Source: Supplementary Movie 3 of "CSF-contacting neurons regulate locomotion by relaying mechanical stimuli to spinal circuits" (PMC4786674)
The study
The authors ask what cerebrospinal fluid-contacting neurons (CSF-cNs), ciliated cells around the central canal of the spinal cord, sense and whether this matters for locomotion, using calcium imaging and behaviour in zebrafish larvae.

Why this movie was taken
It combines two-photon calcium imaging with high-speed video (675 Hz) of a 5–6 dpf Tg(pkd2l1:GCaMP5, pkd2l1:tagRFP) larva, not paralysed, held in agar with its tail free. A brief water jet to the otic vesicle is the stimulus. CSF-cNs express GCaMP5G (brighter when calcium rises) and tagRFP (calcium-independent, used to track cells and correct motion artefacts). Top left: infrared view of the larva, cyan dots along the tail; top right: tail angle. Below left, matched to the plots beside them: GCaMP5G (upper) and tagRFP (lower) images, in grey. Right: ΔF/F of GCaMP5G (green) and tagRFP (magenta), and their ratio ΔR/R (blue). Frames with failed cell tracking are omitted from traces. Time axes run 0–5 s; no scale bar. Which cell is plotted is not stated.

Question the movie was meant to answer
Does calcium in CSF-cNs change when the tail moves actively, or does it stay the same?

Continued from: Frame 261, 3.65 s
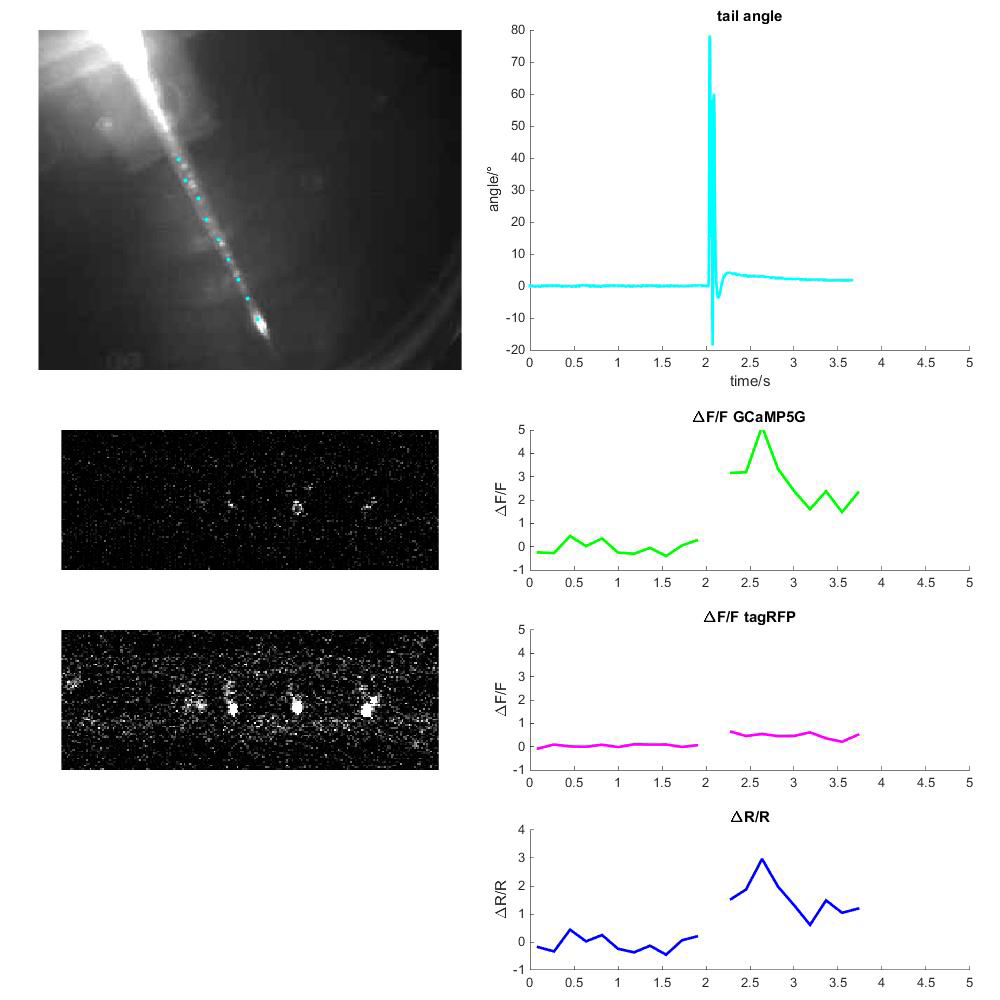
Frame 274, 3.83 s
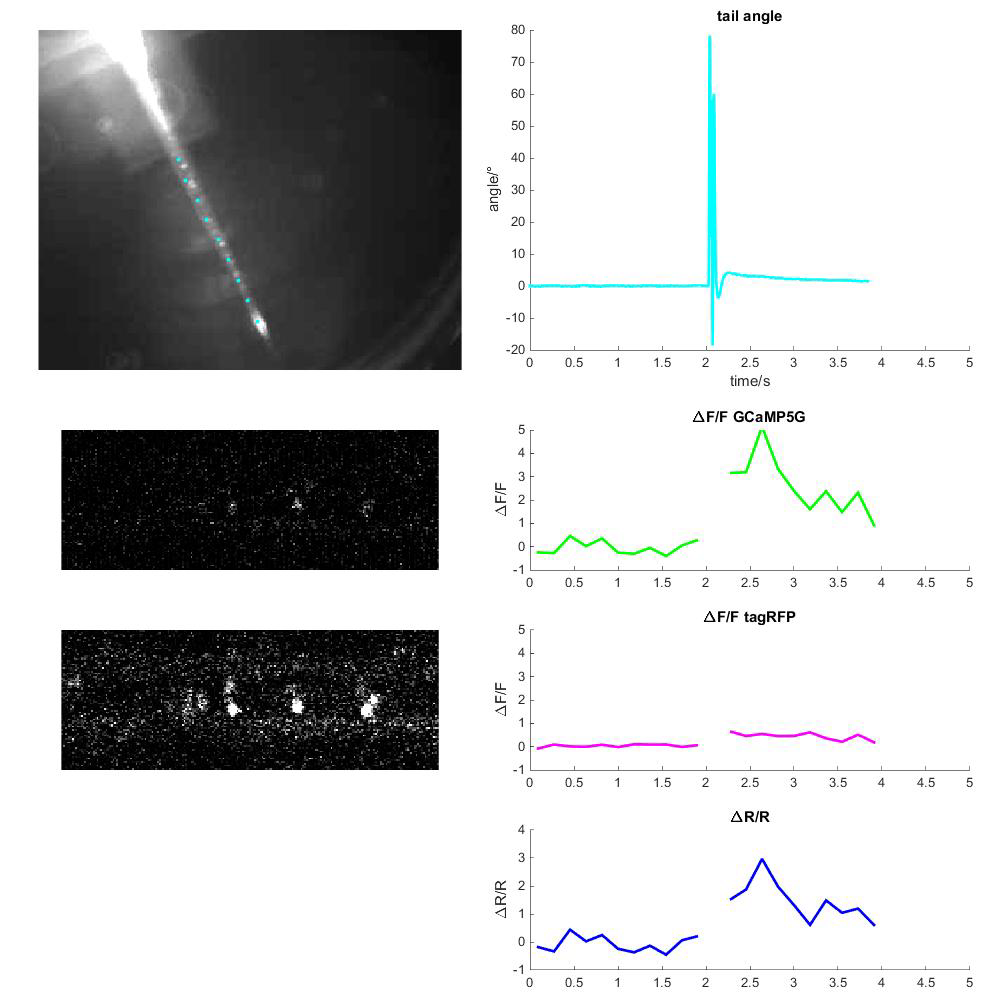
The plotted CSF-cN resumes its return toward rest nearly two seconds after the escape. GCaMP5G falls from about 2.3 to 0.9, its lowest since the bends, and the ratio from 1.2 to 0.6. tagRFP also drops, from about 0.5 to 0.2, so roughly half of the GCaMP5G loss probably reflects position or focus.

The sample near 3.55 s is a useful comparison: tagRFP was then also about 0.2, yet the ratio was about 1.0. With the cell apparently in a similar focus, the lower ratio now favours calcium clearance and a slow tail over the steady plateau I allowed last time. The difference is still within the noise, and the ratio touched 0.6 once before and rebounded.

The middle cell loses its clear ring of GCaMP5G but keeps bright tagRFP, matching the trace. Its neighbours do not fall with it: the one on one side still has about three times its resting GCaMP5G, the one on the other about one and a half times. The tail eases to about 1.5–2° without beats, so nothing new appears to be driving the cells.

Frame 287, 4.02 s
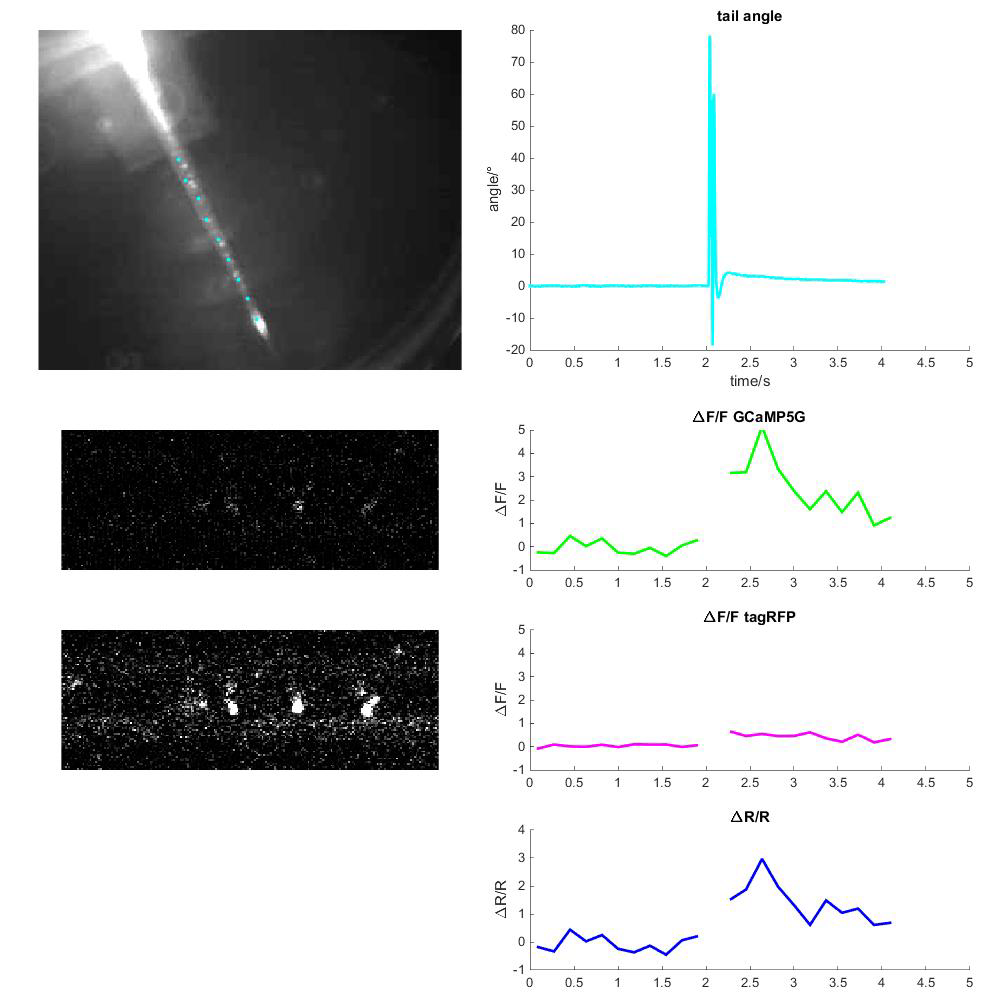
The plotted CSF-cN stays at a low but still raised calcium level two seconds after the escape, with no new activation. GCaMP5G edges up from about 0.9 to 1.25, but tagRFP rises with it, from 0.2 to 0.35, so the ratio barely moves, from about 0.6 to 0.7. The small GCaMP5G upturn is therefore mostly position or focus.

When the ratio first touched 0.6, near 3.2 s, it rebounded to 1.5 in the next sample; this time it stays low. That strengthens the case for slow clearance, although two samples just above the resting maximum of about 0.45 cannot exclude a small lasting offset from a changed imaging depth.

The middle cell remains the clearest in GCaMP5G. The bright neighbour on one side still shows two to three times its resting signal, so the slow tail is not confined to one cell. The tail rests near 1.5° without beats, so the remaining calcium probably reflects the earlier bout rather than current movement.

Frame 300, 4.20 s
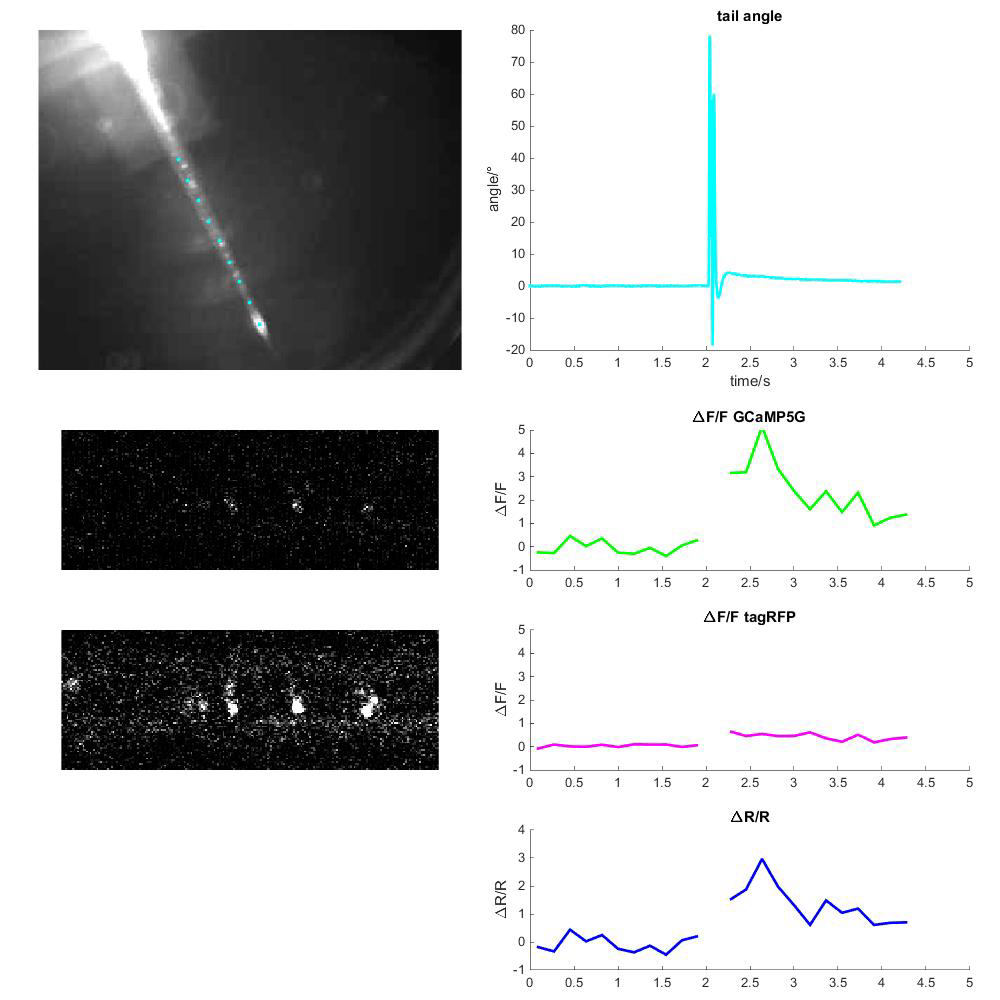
The plotted CSF-cN shows no further clearance and no new activation: its ratio stays at about 0.7, just above the resting maximum of about 0.45. GCaMP5G edges up from about 1.25 to 1.4, but tagRFP rises slightly too, from 0.35 to 0.4, so that small increase reflects position or focus.

Three successive ratios between 0.6 and 0.7 now look flatter than the steady slow clearance I favoured. Calcium may be leaving very slowly or be held up by weak continuing entry. Equally, because tagRFP has not returned to its pre-escape level, the cell may be sampled in a different plane, leaving a lasting offset in the ratio. Waiting for tagRFP to return to baseline would help separate these.

The middle cell keeps the clearest GCaMP5G, and the bright neighbours on either side stay at about two to three times their resting signal, also without a trend. The tail rests near 1.5° without beats, so no new movement is driving the cells.

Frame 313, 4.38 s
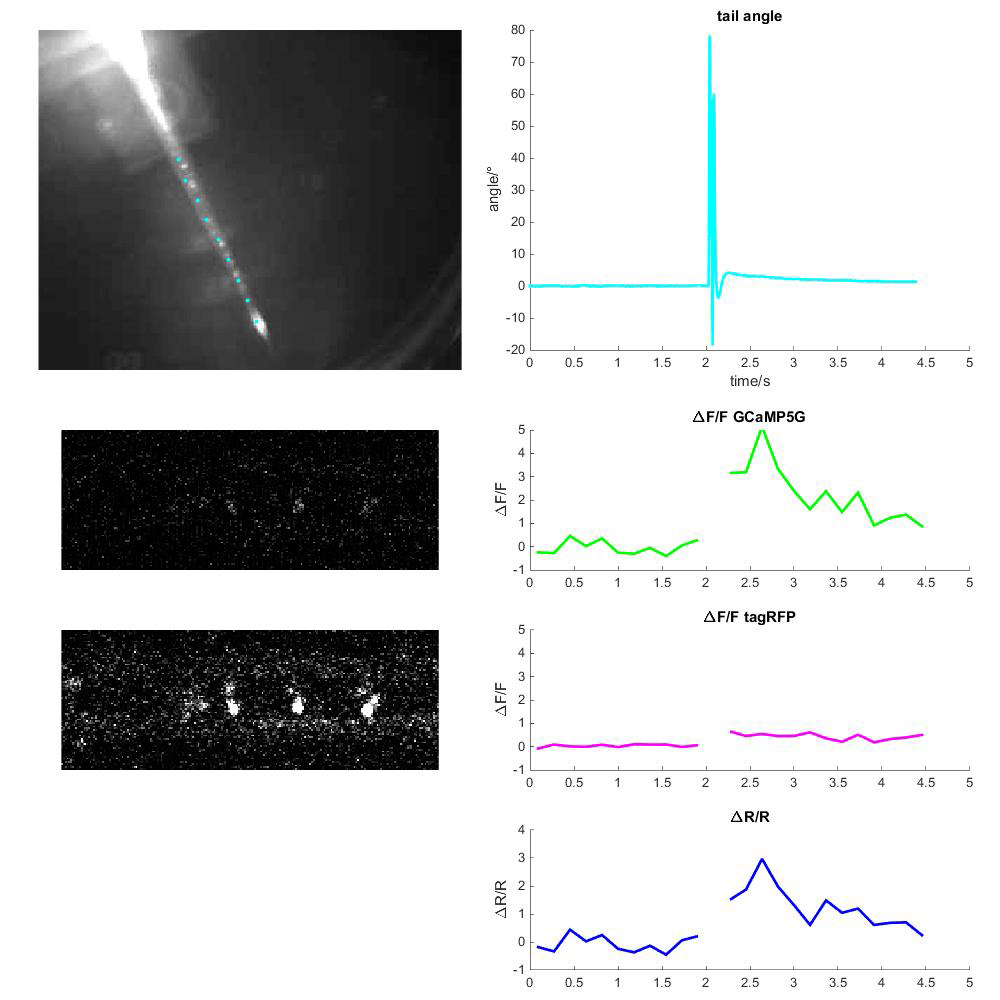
The plotted CSF-cN re-enters its resting calcium range for the first time since the escape, about 2.4 s after the bends. GCaMP5G falls from about 1.4 to 0.85 while tagRFP rises from 0.4 to 0.5, so the ratio drops from 0.7 to about 0.2. The middle cell dims to faint speckle in GCaMP5G but keeps bright tagRFP.

tagRFP is back near its level during the peak, when the ratio was about 3. With similar tagRFP brightness but a much lower ratio, a change of focus cannot easily explain the whole transient; calcium probably rose and has now been largely cleared. This also weakens the lasting ratio offset I proposed last time, since the ratio can approach baseline while tagRFP is still raised. The remaining GCaMP5G excess is mostly position or focus.

One low sample could still rebound, as it did after 3.2 s. The tail rests near 1.5° without beats, so this recovery accompanies no new movement.

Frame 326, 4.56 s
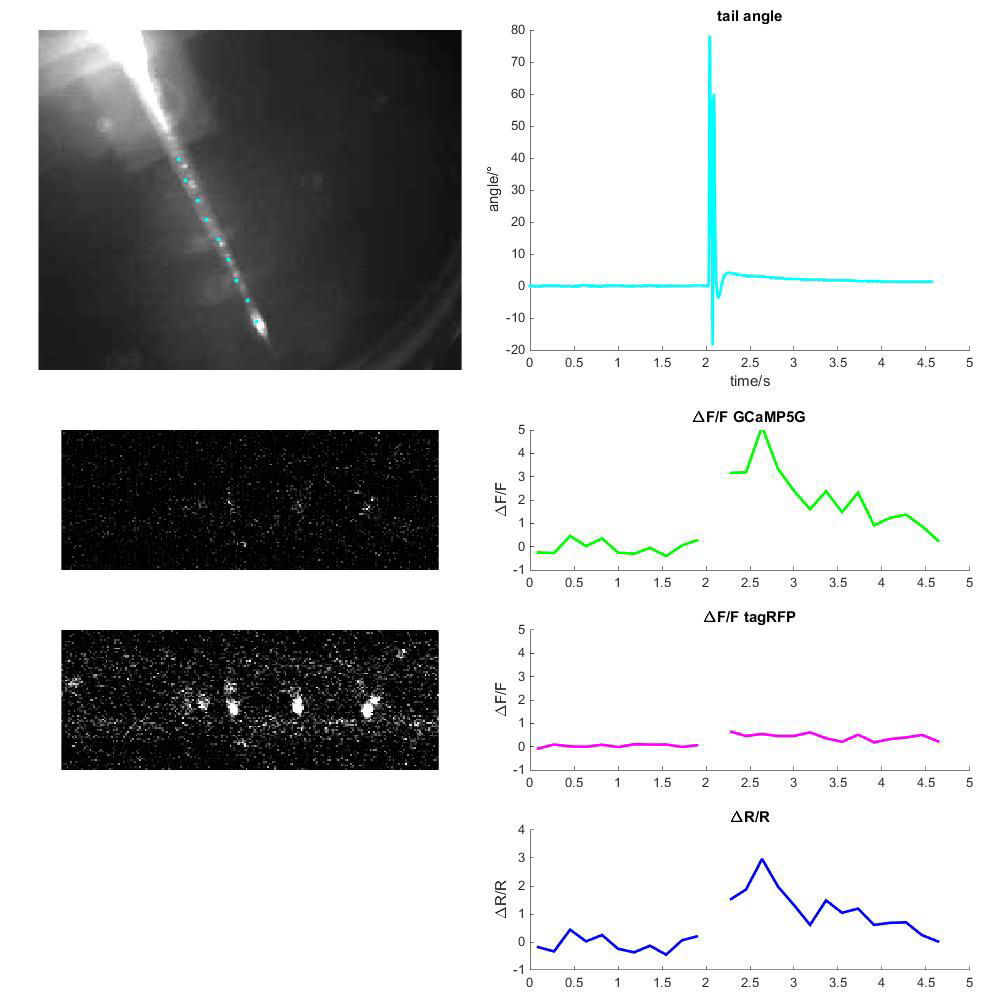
The plotted CSF-cN has now returned fully to its resting calcium level, about 2.5 s after the escape. The ratio falls from about 0.2 to 0, so the previous low value did not rebound as the one near 3.2 s did. GCaMP5G drops from about 0.85 to 0.25 and tagRFP from 0.5 to 0.2, so what little GCaMP5G excess remains is position or focus.

Three samples with tagRFP near 0.2 can now be compared: the ratio was about 1.0 near 3.55 s, 0.6 near 3.9 s and is 0 now. At matched tagRFP brightness, this supports real calcium clearance and argues strongly against the lasting offset I considered.

The middle cell fades to faint speckle, while one neighbour shows a few brighter GCaMP5G pixels, too few to call activity. The tail still rests near 1.5°, so this small residual bend is not enough to keep calcium raised. The transient fits a response to the escape, though its mechanical or synaptic origin remains open.

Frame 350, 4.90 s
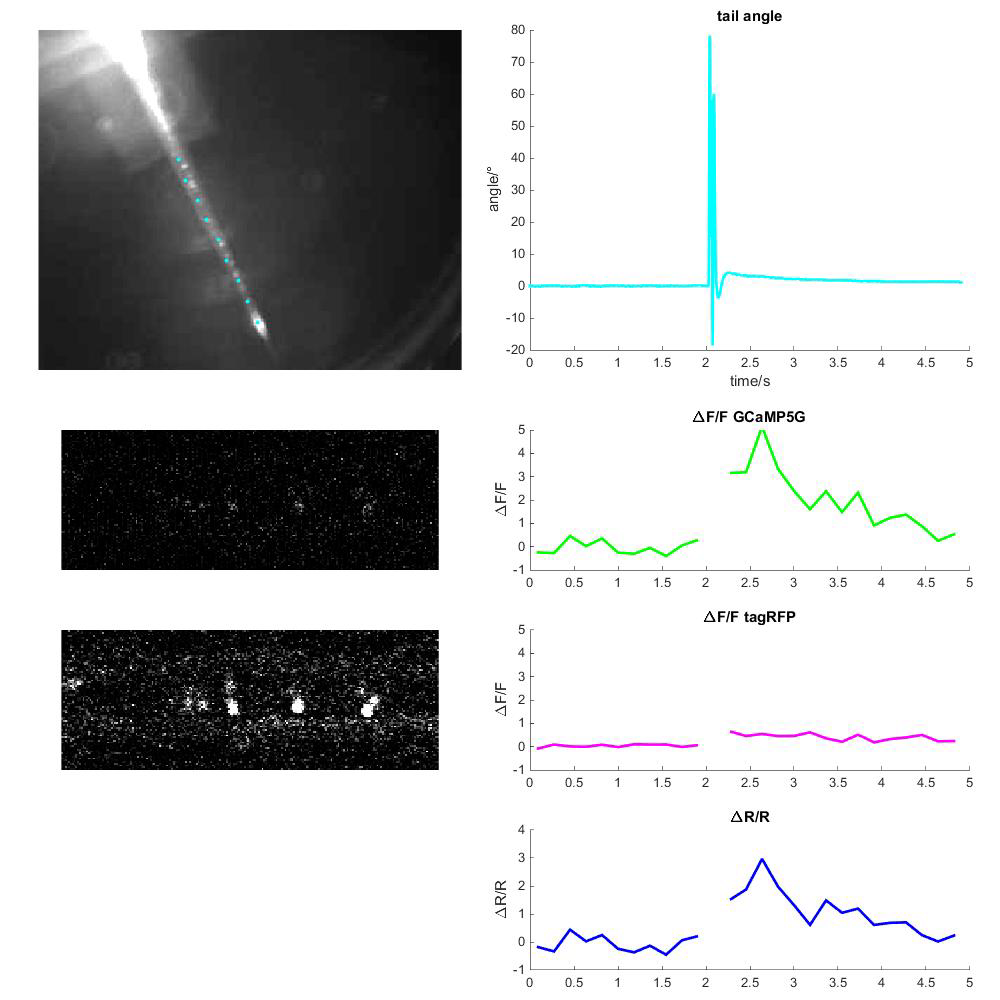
The plotted CSF-cN stays within its resting calcium range almost three seconds after the escape. The ratio rises from about 0 to 0.25 and GCaMP5G from 0.25 to 0.55, while tagRFP holds near 0.25, so focus does not explain the step. It is no larger than the swings seen before movement, however. "Returned fully" was slightly too firm: the last three ratios average just above the resting mean, so a trace of residual calcium remains possible. The bright neighbours are faint but still somewhat above their resting GCaMP5G, and the tail rests below 1.5° without beats.

In the plotted cell, then, calcium rose with one bout of active bending and recovered over about 2.5 s, outlasting a movement of roughly 0.1 s; the images show a smaller rise in neighbouring cells. The onset fell in the untracked gap. Mechanical activation, perhaps through Pkd2l1, which isolated CSF-cNs need to respond to pressure (PMC6143598), and synaptic drive from the motor circuit both fit; comparing fictive swimming in a paralysed larva would help separate them.

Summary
CSF-cNs contact the fluid of the central canal and, from other work, signal to spinal motor circuits (PMC5428266). They could therefore report body bending to the circuits that produce it. From 0 to 2.0 s the larva kept its tail at 0°, and the plotted CSF-cN's ratio stayed within about ±0.45. Just after 2.02 s the larva made an escape-like movement, with bends of about 78°, −18° and 60°, ending within roughly 0.15 s. The jet probably recruited hindbrain escape neurons.

The cell could not be tracked during the bends. When tracking resumed near 2.28 s its ratio was 1.5, and it peaked near 3 at 2.64 s. Calcium then fell quickly to about 1 by 3.0–3.7 s, lingered near 0.6–0.7 around 4 s, and re-entered the resting range from about 4.5 s. Neighbouring CSF-cNs also gained GCaMP5G straight after the bends, one of them to about four times its resting signal for roughly a second. The tail made no further beats while its small residual bend relaxed from about 4° to just over 1°.

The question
Calcium changes: it rises with active tail movement in the plotted cell and, judged from the images, more weakly in several neighbours. The rest frames (0.00–1.99 s) set the baseline, the tail trace in the 2.19 s frame records the completed bends, the 2.19–2.92 s frames show the rise and early decay, and the 4.38–4.90 s frames show recovery. tagRFP rose only to about 0.6, and the ratio returned to baseline while tagRFP was still raised, so displacement or focus alone cannot easily explain the transient.

The answer is clear for one cell and one bout, but partial overall. The onset lies in the untracked gap, neighbouring cells have no ratio traces, and neither a mechanical nor a synaptic cause is shown.

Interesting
First, calcium in the plotted cell peaked about 0.5 s after beating ended, whereas its bright neighbours were brightest in the first scan after the bends. Calcium entry may outlast the bends in some cells through prolonged depolarisation or channel opening, although GCaMP5G is slow and the peak is one sample. Confidence is low; faster indicators, repeated bouts and electrophysiology would test it.

Second, the response was shared but uneven. The middle cell, very probably the plotted one, rose most; the neighbour on one side and a fainter cell beyond it rose clearly, the neighbour on the other side less, and some tagRFP-positive cells not at all. CSF-cNs may differ in subtype, side or sensitivity to bend direction. Confidence in the shared rise is moderate, and in its cause low, because focus and expression differ between cells; ratio traces for every cell during left and right bends, with dorsal and ventral positions mapped, would help.

Third, the cells lay about two-thirds of a cell body along the cord from their resting place just after the bends and slid back as the residual bend relaxed over nearly 3 s, while tagRFP stayed somewhat raised. Passive tissue or agar relaxation, or lingering muscle tone, could explain this. The residual bend is clear, its cause unknown. Muscle recordings, or passive bending of paralysed larvae, could separate these and test whether bending alone raises calcium.

